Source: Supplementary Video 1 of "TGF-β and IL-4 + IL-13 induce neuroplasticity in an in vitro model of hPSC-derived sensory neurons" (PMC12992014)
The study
The authors set up a protocol for making peripheral sensory neurons from human pluripotent stem cells (H9/WA09 line), by way of vagal neural crest cells grown as floating spheroids. They then use the cultures to test effects of the cytokines TGF-β and IL-4 + IL-13 on sensory neurons.

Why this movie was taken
It documents the differentiation protocol itself; no cytokine treatment is mentioned for it. Day-16 vagal neural crest spheroids are plated on a surface coated with poly-L-ornithine, fibronectin and laminin, kept in sensory neuron differentiation medium for 6 days, then switched on day 22 to maturation medium. Single panel, label-free greyscale transmitted-light imaging in an IncuCyte S3, 20x, no fluorescent marker. The caption gives one picture every 2 h from day 16 to day 42. The printed clock runs from 0d 0h 0m to 26d 9h 0m, apparently counted from day 16; intervals may not be perfectly regular. The scale bar is labelled 200 µm.

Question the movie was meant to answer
How do the plated cells change in shape and arrangement during differentiation and maturation, and when?

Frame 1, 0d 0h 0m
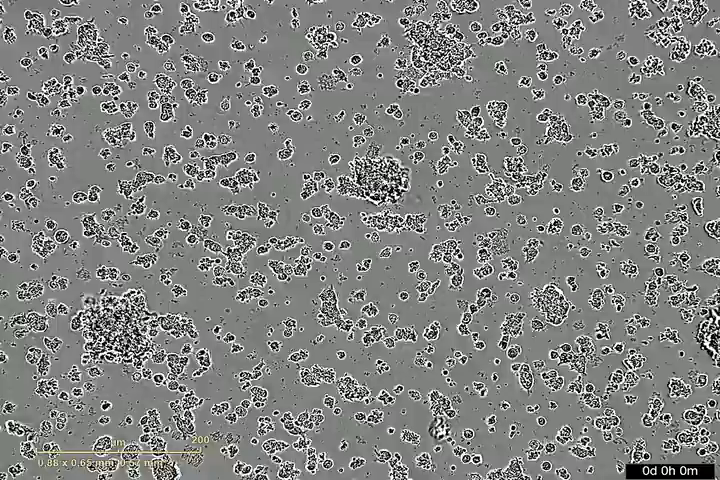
Vagal neural crest cells, derived here from human pluripotent stem cells, are migratory, multipotent progenitors. In embryos, neural crest gives rise to peripheral neurons and glia as well as non-neural cells, while vagal sensory ganglia also receive neurons from placodes. Progenitors committing to a sensory fate normally leave the cell cycle, extend neurites tipped by growth cones, and gather their cell bodies into ganglia. The coating supports this: poly-L-ornithine holds cells by charge, while fibronectin and laminin engage integrins, giving migrating cells and growth cones traction. The movie asks when these changes in shape and arrangement occur through six days of differentiation medium and then maturation.

At plating, the cells have settled but barely engaged the matrix. Most are rounded and refractile, as single cells of roughly 10–15 µm or small clumps, with much bare substrate between them. A few compact aggregates near 100 µm across remain, so the spheroids were probably largely broken up before or during plating. Occasional cells with short points or tapered outlines may be starting to attach, but no neurite network is visible. Small particles between cells are probably fragments from dissociation, and some round cells may be dying; without a marker, neither viability nor fate can be read from shape.

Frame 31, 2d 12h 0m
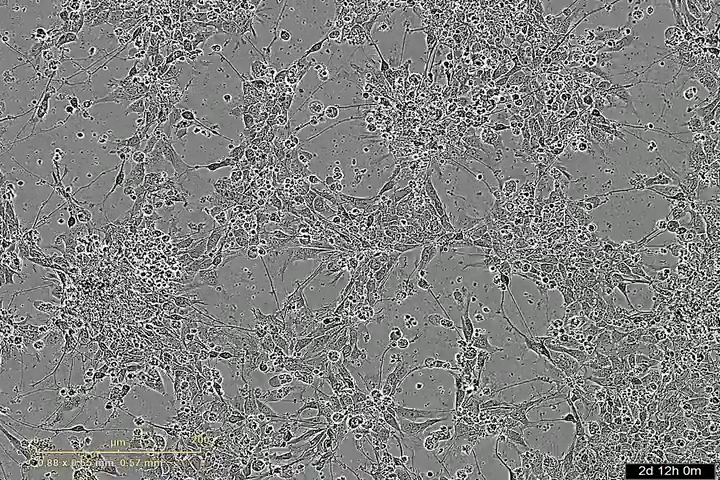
The neural crest cells have gripped the matrix, spread and joined into a connected sheet of islands. Engagement is quick where cells are many: within 2–4 h the larger clumps flatten and put out protrusions, and by about 10 h neighbouring islands merge, as expected when integrins bind fibronectin and laminin and actin-driven protrusions pull cells out. Many small clumps and single cells stay round for longer. The large aggregates also open early: short spikes ring them by 6 h, and by 10–14 h these have become radial skirts of elongated cells, consistent with neural crest-like migration away from a crowded core. Bare matrix keeps shrinking until about 2d, to roughly half its starting share, then levels off. Spreading and migration, perhaps with division, account for this; the frames cannot count divisions.

Thin, straight processes leave aggregates and cross bare gaps by about 10–12 h, and from about 1d small spindle-shaped or bipolar cells add more that bridge the islands. These are probably early neurites, but migrating progenitors and glial precursors can look similar. Broad, flat cells lie beneath and between them, so the population already looks mixed. Bright round cells on the islands could be neuronal cell bodies, dividing cells or dying ones.

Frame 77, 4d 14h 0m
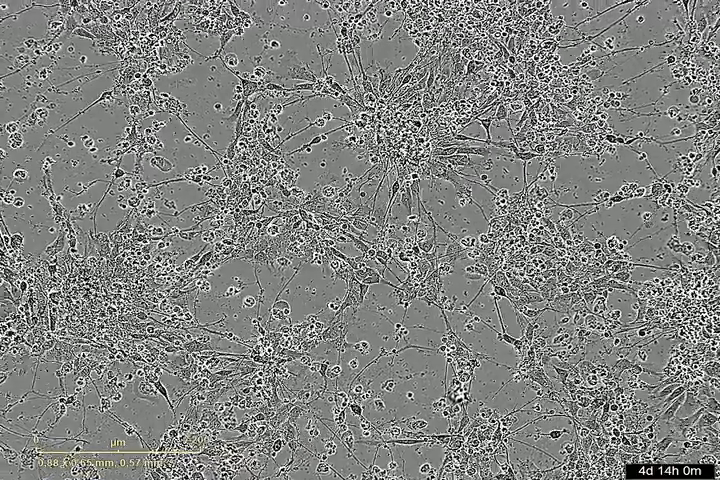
The cells are shifting from spreading to gathering: parts of the connected sheet are resolving into denser clusters joined by narrow bridges. Some gaps open from about 3d as broad bridges of flat cells thin, while others fill with processes and cells, so the total share of bare matrix hardly changes. From about 3d 23h, the upper central cluster draws together, and by 4d 14h it is a compact mound of round cells with elongated cells and processes radiating from it. Probably cell-cell adhesion and actomyosin tension now locally outweigh grip on the matrix, as when ganglia condense. In chick trigeminal ganglia N-cadherin holds placodal neurons together (PMC9475207), and human stem cell-derived sensory neurons fail to cluster when the chemokine receptor CXCR4 is blocked (PMC6176946), so attraction could act here too. The radial cells could be pulling inward or still migrating out; these frames do not settle which.

Longer, thinner processes now cross the gaps between clusters, some beaded or branching, which strengthens the case for early neurites. Flat cells persist around the clusters, so the culture remains mixed. Loose round cells and fragments lie in the gaps, so some cells may also be dying or detaching. This reorganisation begins before the maturation medium, so that switch cannot be its trigger.

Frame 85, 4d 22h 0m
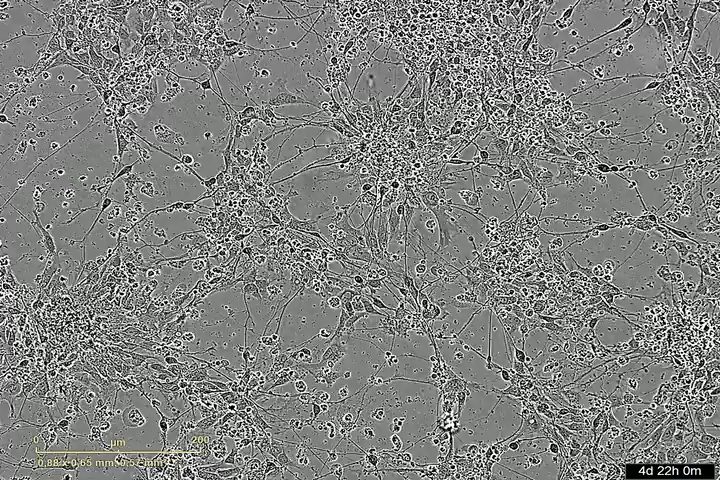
The clusters keep condensing, and individual cells now speak to a question left open earlier: traffic around the central mound runs both ways. One dark, spindle-shaped cell below the mound travels along a radial process to the mound's edge, covering roughly 70–80 µm in about five hours (judged against the mound, because the field itself shifts). This is probably a young neuron or migrating progenitor drawing its cell body along its leading process, which would help gather cell bodies as ganglia do. Meanwhile, a flat cell beside it spreads a broad fan onto bare matrix away from the mound, then narrows again, so non-neuronal-looking cells can still push outward by actin-driven protrusion.

Above the mound, a rounded gap stays open at about the same size, roughly 30–40 µm across, so tension and adhesion around it are near balance for now. Thin, beaded processes crossing the gaps are clearer, and many run straight, probably under tension. Their neuronal identity remains unproven, and the culture is still in differentiation medium.

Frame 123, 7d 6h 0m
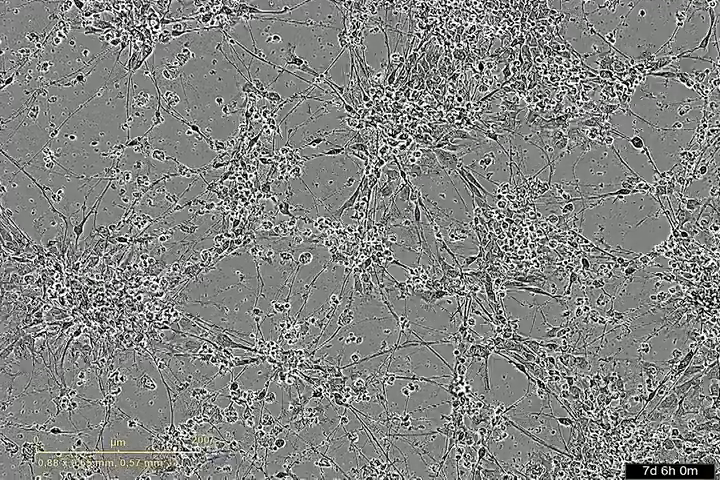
The clusters are becoming hubs linked by cords, a ganglion-like layout. No pictures exist between 5d 2h and 5d 21h, and in that time the central mound merged with the dense mass above it, so the merging itself is unseen. Clear gaps then separate it from neighbouring clusters, crossed mainly by thin processes. From about 6d 11h several links thicken into straight, parallel bundles, and by 7d 6h stout cords run from the mound to the clusters below. Neurites probably fasciculate here, in other systems through adhesion molecules such as L1 and NCAM, while tension straightens them. Spindle-shaped cells lie along the cords, either migrating neurons or glial precursors using neurites as tracks; shape alone cannot separate these. Flat cells still fan out beneath the mound, so a non-neuronal-looking fraction persists.

The switch to maturation medium is due near 6d, and the field jumps by about 30 µm between 5d 23h and 6d 0h, which fits handling of the plate. Apart from that shift, the cells show no abrupt change up to 6d 5h. The later thickening could reflect the new medium or simply continue the earlier programme. Rounded cell bodies stand out more at 7d 6h, but focus may contribute, so this does not establish maturation.

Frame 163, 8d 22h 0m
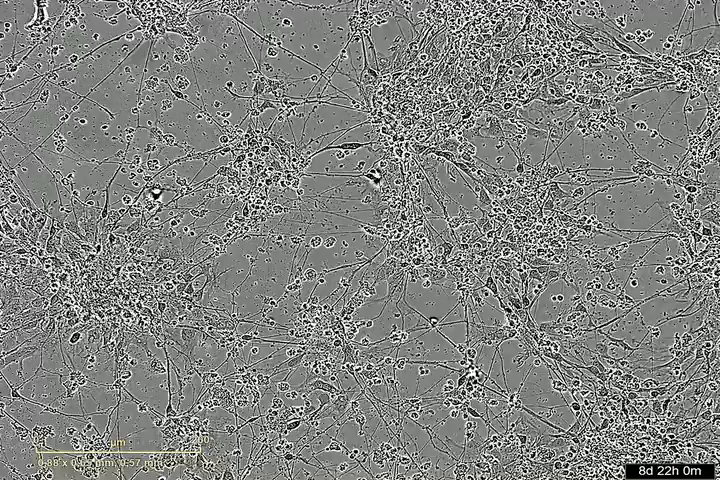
The ganglion-like hubs are consolidating, and the cords between them now look like routes along which hubs merge. By 8d 15h, the left cord below the central mound and the cluster at its end have become a continuous column of rounded cell bodies, while the gap beside it has narrowed. Shortening under actomyosin tension probably combines with migration of cell bodies along neurites; in other neuronal cultures tension along neurites draws cell bodies into clusters against their grip on the substrate (PMC3904852). The loose band of cells left of the mound also gathers into a rounder island, suggesting that local cohesion still overcomes grip on the matrix.

Traffic remains two-way: a dark, teardrop-shaped cell with a leading process leaves the mound's right edge at about 8d and crosses the gap to the edge of the neighbouring cluster by 8d 20h. It covers roughly 65 µm in 19 h, several times slower than the cell that joined the mound earlier, pausing on the way. Fine, nearly parallel processes increasingly join the rounded island to the column, consistent with continued neurite growth. Spindle-shaped and broad flat cells persist, so the culture remains mixed. These changes are gradual and extend earlier trends, giving no clear sign of a distinct response to maturation medium.

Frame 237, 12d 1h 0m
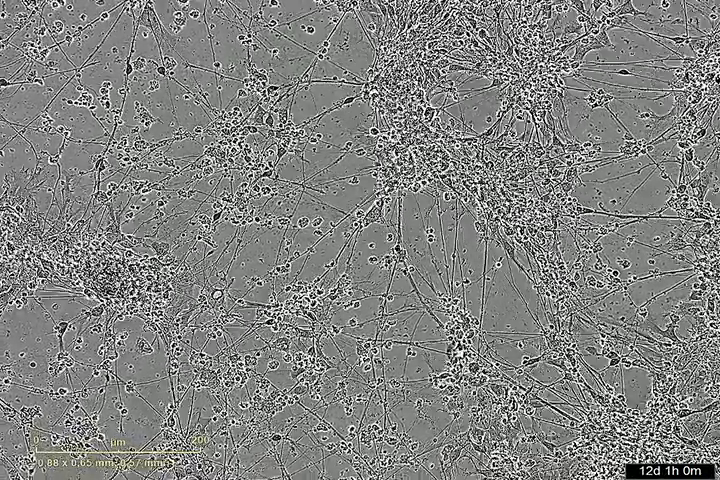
The hubs are fusing and shedding their cell-rich bridges, while neurite-like processes persist as tensioned cables. By 9d 23h, the broad bridge of spindle-shaped cells running from the central mass toward the lower-right hub has thinned. By 10d 11h, the former column and its neighbouring cluster have drawn upward into one mass, leaving a fan of straight processes across bare matrix. Probably cell bodies withdraw under actomyosin tension while anchored neurites stretch or keep growing.

The separation is not permanent: by 11d 12h, a tongue of cells advances down these processes, nearly reconnecting the hubs by 12d 1h, probably using them as tracks. Late in the interval, the upper mass also opens a hole crossed by fine strands, so tension can tear hubs as well as compact them.

The island left of the mound, which I described as gathering, has loosened by 12d 1h, so cohesion does not win everywhere. The cables strengthen the neuronal interpretation, but cannot establish sensory identity or maturity.

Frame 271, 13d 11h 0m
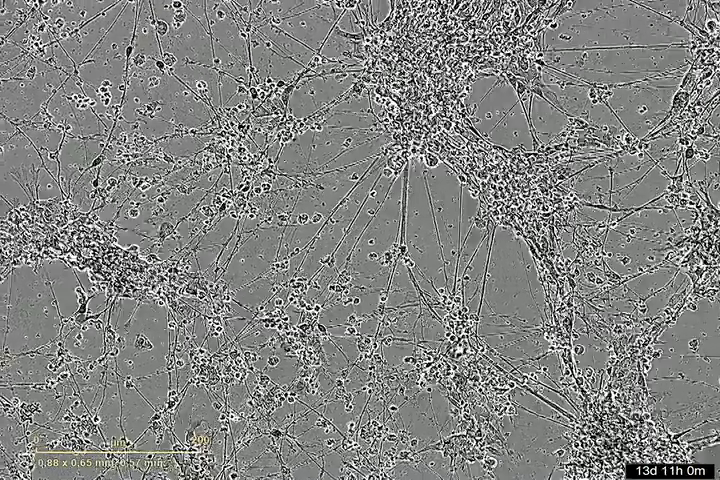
The hubs are tightening into a few compact, sharp-edged masses joined by cords, and the lower-right hub is now firmly reconnected. The tongue of cells that advanced toward it persists and narrows into a dense cord by 13d 11h, so that link was rebuilt rather than briefly bridged. Beside it, a broad sheet of flat and spindle-shaped cells from about 12d 18h draws into a second arm toward the right-hand cluster, leaving bare matrix outside. The left-edge mass likewise becomes a smooth-bordered band as its flat skirt shrinks and a gap clears below. Smooth, inward-curving borders suggest actomyosin tension held by cell-cell adhesion.

The hole in the upper mass largely closes by 12d 12h, then a gap opens farther right by 12d 18h and rounds up, so tears can heal and reopen elsewhere. Below the mound, one neurite-like cable thickens, probably by bundling. The scattered islands to its left remain loose, perhaps because too few cells touch to pull together.

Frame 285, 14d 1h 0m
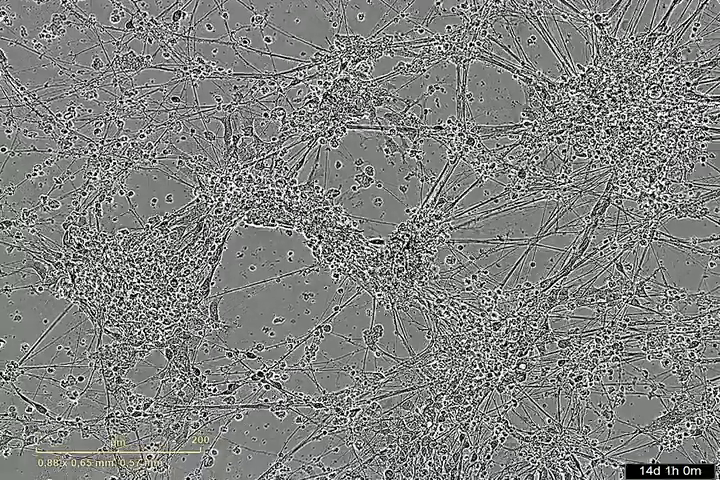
The culture keeps refining its links slowly until 13d 23h. In the cord feeding the lower-right hub, the stretch nearest the hub slims to a few parallel, neurite-like cables by about 13d 18h, while round cell bodies stay clumped midway along it. Cell bodies probably migrate or are pulled off that stretch, leaving neurites under tension. The opening beside the upper mass persists with spindle-shaped cells along its strands, so this tear has not healed as the earlier one did. The single neurite-like cable below the mass spans about 120 µm.

At 14d 0h every hub and cord differs at once, within one hour of the previous frame, and the new arrangement is still there at 14d 1h. Cells here have taken many hours to move tens of micrometres, so this is almost certainly a different patch of culture, not a reorganisation. It shows similar architecture: hubs and an arched band of round cell bodies enclosing bare matrix, dense straight bundles, and some flat cells at the margins. The ganglion-like layout is therefore not peculiar to one spot, but its denser neurite-like network cannot be read as sudden outgrowth.

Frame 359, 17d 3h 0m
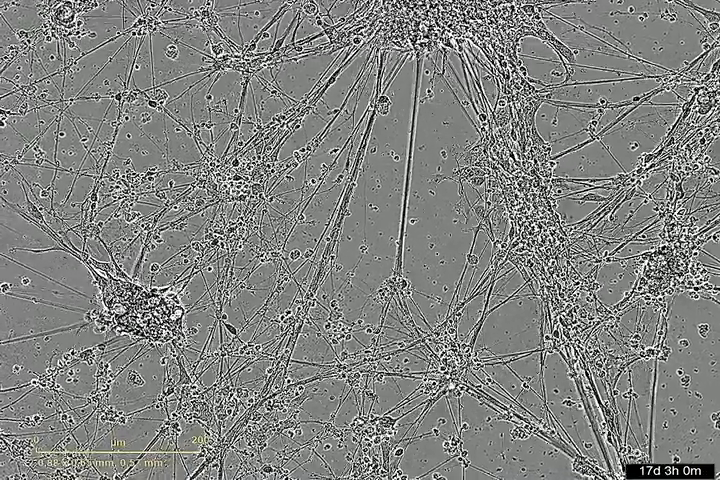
The hubs keep compacting while the neurite-like cables between them lengthen. In the second patch, by 15d 2h, cell bodies have left the right limb of the arch and gathered into a tight knot, leaving mostly bundled processes behind.

At 15d 7h every structure differs again within one hour. The upper mass, single cable below it, cord toward the lower right and loose islands to the left match the first patch, displaced within the field, so the view has probably returned there. Over the 31 h that this patch was out of view the cable lengthened from about 120 to 185 µm.

The mass then draws up relative to its neighbours, and the cable stretches to about 210 µm by 15d 14h and 285–290 µm by 17d 3h, roughly 2 µm per hour. Actomyosin contraction probably pulls the cell bodies back; an anchored neurite bundle under such pull can lengthen by adding material along its shaft. This towed growth is known from other neurons, and stretched rat sensory axons can sustain about 400 µm per hour (PMC4532915), so the pace here is modest. Meanwhile the left-hand band shortens into a dense, sharp-edged mound, its tail thinning to spindle-shaped cells and strands. Most cables hold, suggesting firm anchorage, but this still does not establish sensory identity.

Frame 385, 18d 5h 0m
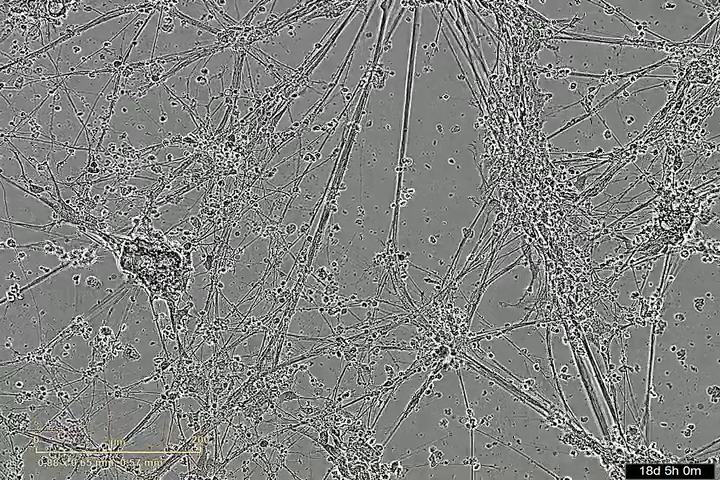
Tension keeps concentrating cell bodies into smaller hubs, and the left-hand mound now shows the balance of forces on it. The mound tightens from roughly 115 to 90 µm across and shifts slightly toward its upper-right neighbours. By about 17d 16h, its lower edge is drawn into narrow tethers and its broad tail into a straight cord, as expected when actomyosin contraction works against a few firm anchors. Loose round cells that touched its outer edge stay on a cable there as the mound withdraws, so not every cell is held by its adhesion; some may be dying. This shrinkage could reflect packing, piling upward or cell loss.

The upper mass also retreats further after allowing for field shift, exposing straight neurite-like cables above the cell-rich right-hand cord. Its central cable reaches roughly 310 µm without breaking, fitting continued towed growth, though stretching or sliding of bundled processes could contribute. Elsewhere the network's layout barely changes, pointing to remodelling rather than a new stage.

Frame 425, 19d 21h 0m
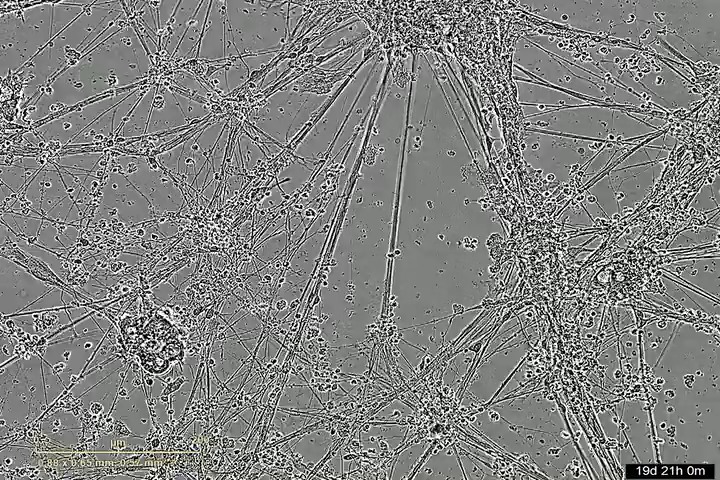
Tension keeps rounding the smaller hubs and drawing neighbours together, and some anchors now give way. The left-hand mound stays almost in place after allowing for the field shift, but its lower tethers become sparse and the freed edge bulges smoothly by 19d 8h, as expected when cohesion and contraction go unopposed. Its cell-rich tail persists until 19d 14h; by 19d 21h a spindle-shaped group lies farther out, joined to the mound only by thin strands. Those cells probably withdrew along the tail or were pulled off it; the field jumps at the same time, so plate handling may have contributed.

The right-hand cluster moves about 65 µm toward the broad cord, mostly between about 18d 15h and 19d 11h, with little further travel by 19d 21h. The cord shifts by less than 10 µm meanwhile, so the cluster is hauled to it rather than the two meeting midway, while straight processes hold the cluster's outer side. The cord's upper stretch slims as cell bodies concentrate lower down. The central cable remains intact; when its upper end returns to view at 19d 21h it measures roughly 335 µm, so it still lengthens, but at under 1 µm per hour. Large round outlines in both hubs could be swollen, dying cells or surface cells coming into focus.

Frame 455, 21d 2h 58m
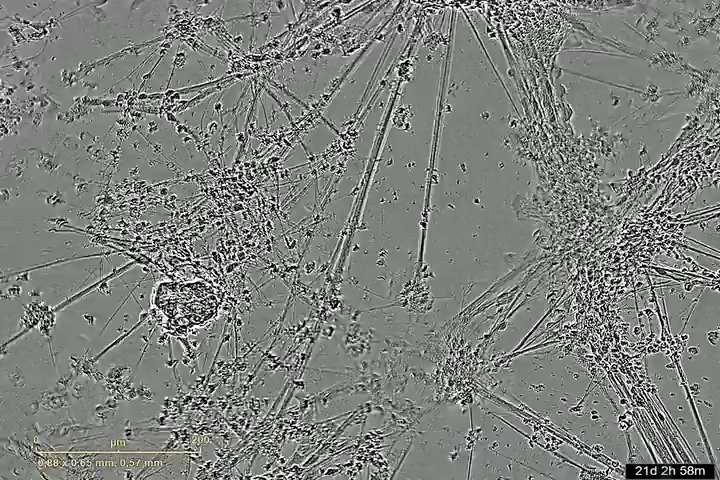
The network remodels slowly for more than a day, with its cables firmly anchored. Until 20d 22h most hubs and cables hold their places, while the right-hand cluster blends further into the broad cord, creeping about another 10 µm toward it. Below the left-hand mound, a multipolar cell repeatedly changes shape and stretches into a tapered link with the mound's lower edge, so contacts still form where tethers had thinned. The central cable stays intact at about 350 µm, so its upper hub is still drawing back slowly.

At 21d 2h 58m many fine processes and the fan joining the central cable's foot to the lower hub seem to vanish, and cords left of the upper islands seem to end in clumps. This comes only 48 minutes after the previous frame, while the whole picture softens, round cells turn dark and the field jumps by about 60 µm. Loss of focus, probably with movement of the plate, explains it better than neurite retraction or death, which should not strike so many processes at once and leave stout cables and the mound in place. This frame therefore cannot show whether any fine process was really lost.

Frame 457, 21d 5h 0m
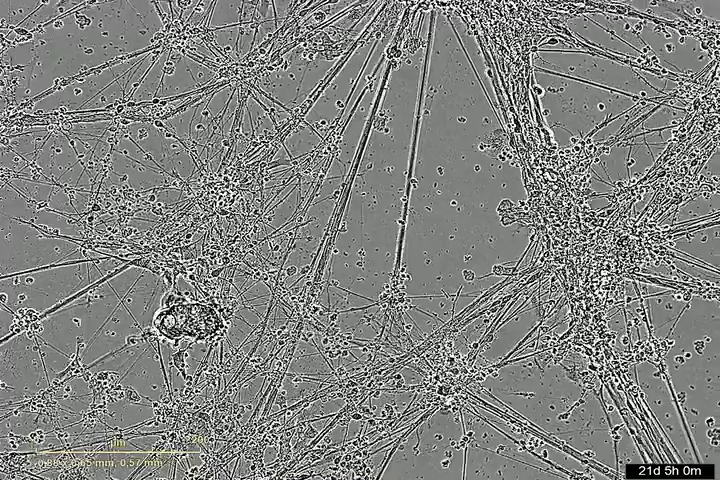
The fine network is intact and still attached: by 21d 4h, thin processes, the cords left of the upper islands and the fan joining the central cable's foot to the lower hub are all in sharp focus in their former layout. Even fast growth cones could hardly rebuild so many links along the same paths in about an hour, so the anchored neurite-like network came through the disturbance unharmed.

The left-hand mound does change. Its body is an oval roughly 80–90 by 55–60 µm lying about 15 µm farther from the sheet above than it did at 20d 20h, and it is joined to that sheet by a narrower neck flanked by gaps. Cohesion probably rounds the mound while the neck holds it under tension; two hours are too short to tell whether the neck is giving way or is the mound's surviving anchor, and the plate movement may have pulled on it. A large rounded, clear area at one end could be a fluid-filled space or a swollen cell, possibly dying. Elsewhere, hubs and main cables keep their arrangement.

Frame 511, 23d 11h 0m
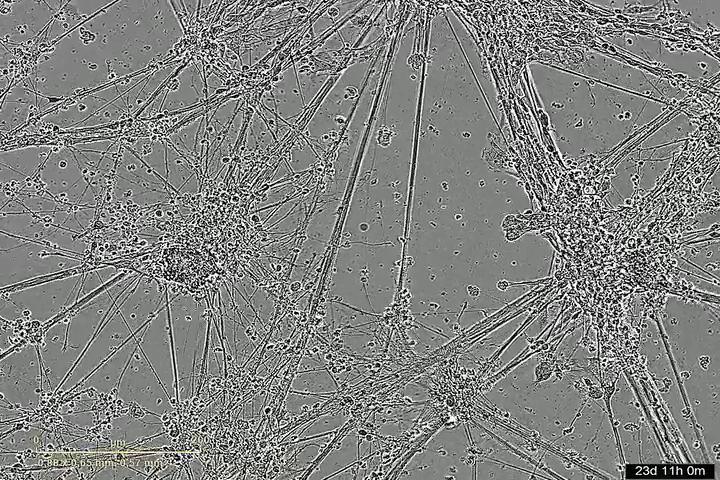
The left-hand mound is drawn back into the sheet above it, so its narrow neck was a surviving link rather than a tear. It first rounds up and swings sideways by about 25–30 µm around 21d 14h, then climbs roughly 80 µm over the matrix, mostly between 21d 22h and 23d 5h. By 23d 11h it lies against the sheet and its rim has softened. Actomyosin tension through the upper cables probably hauled it in against its grip on the matrix; the softer rim could mean new cell-cell contacts with the sheet, partial spreading or a slight change of focus. The large clear area disappears, so it did not herald collapse of the mound. Straight neurite-like processes now fan from its underside to the lower clusters, fitting towed growth or straightening of existing tethers.

The right-hand cord also slims above its hub, exposing parallel cables, while cell bodies concentrate in the hub. At 23d 2h the left margin blurs but later regains its network, a focus loss. The central cable holds.

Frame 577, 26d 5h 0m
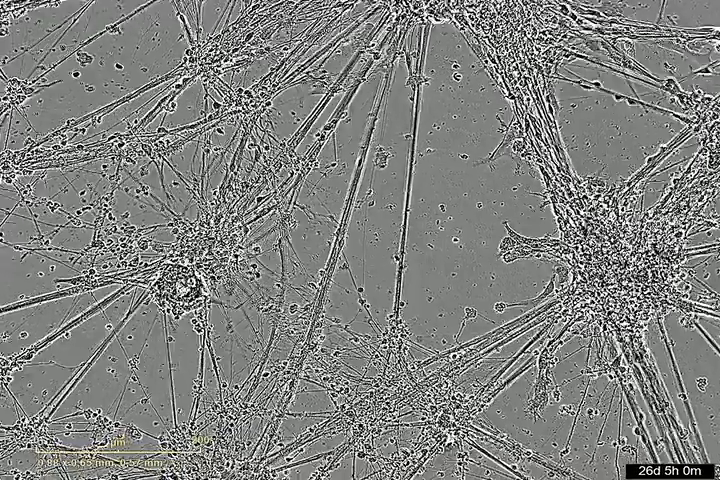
Cohesion and contraction keep packing cell bodies into the right-hand hub, exposing more of the neurite-like cables around it. Its lower column is drawn up by roughly 50–70 µm after allowing for field shift, leaving stout parallel bundles, while its outline tightens. Cell bodies probably migrate along these bundles as actomyosin tension gathers them.

Adhesion at the margin still opposes this. On the hub's inner side, a stalk lengthens from about 50 to 75 µm, partly because the hub recedes from its anchored tip. By 26d 5h that tip flattens into a pointed fan, and a flat cell spreads below it, so some cells remain motile and non-neuronal-looking. Higher on the cord, a thin skirt gives way to a round body by 24d 7h, probably after retracting or dying.

The left-hand mound stays where it was drawn up and regains a sharp rim, so it keeps its own boundary against the sheet instead of dispersing into it. The central cable is intact and now spans roughly 380 µm. This is continued remodelling, not a new stage, and sensory identity still needs markers.

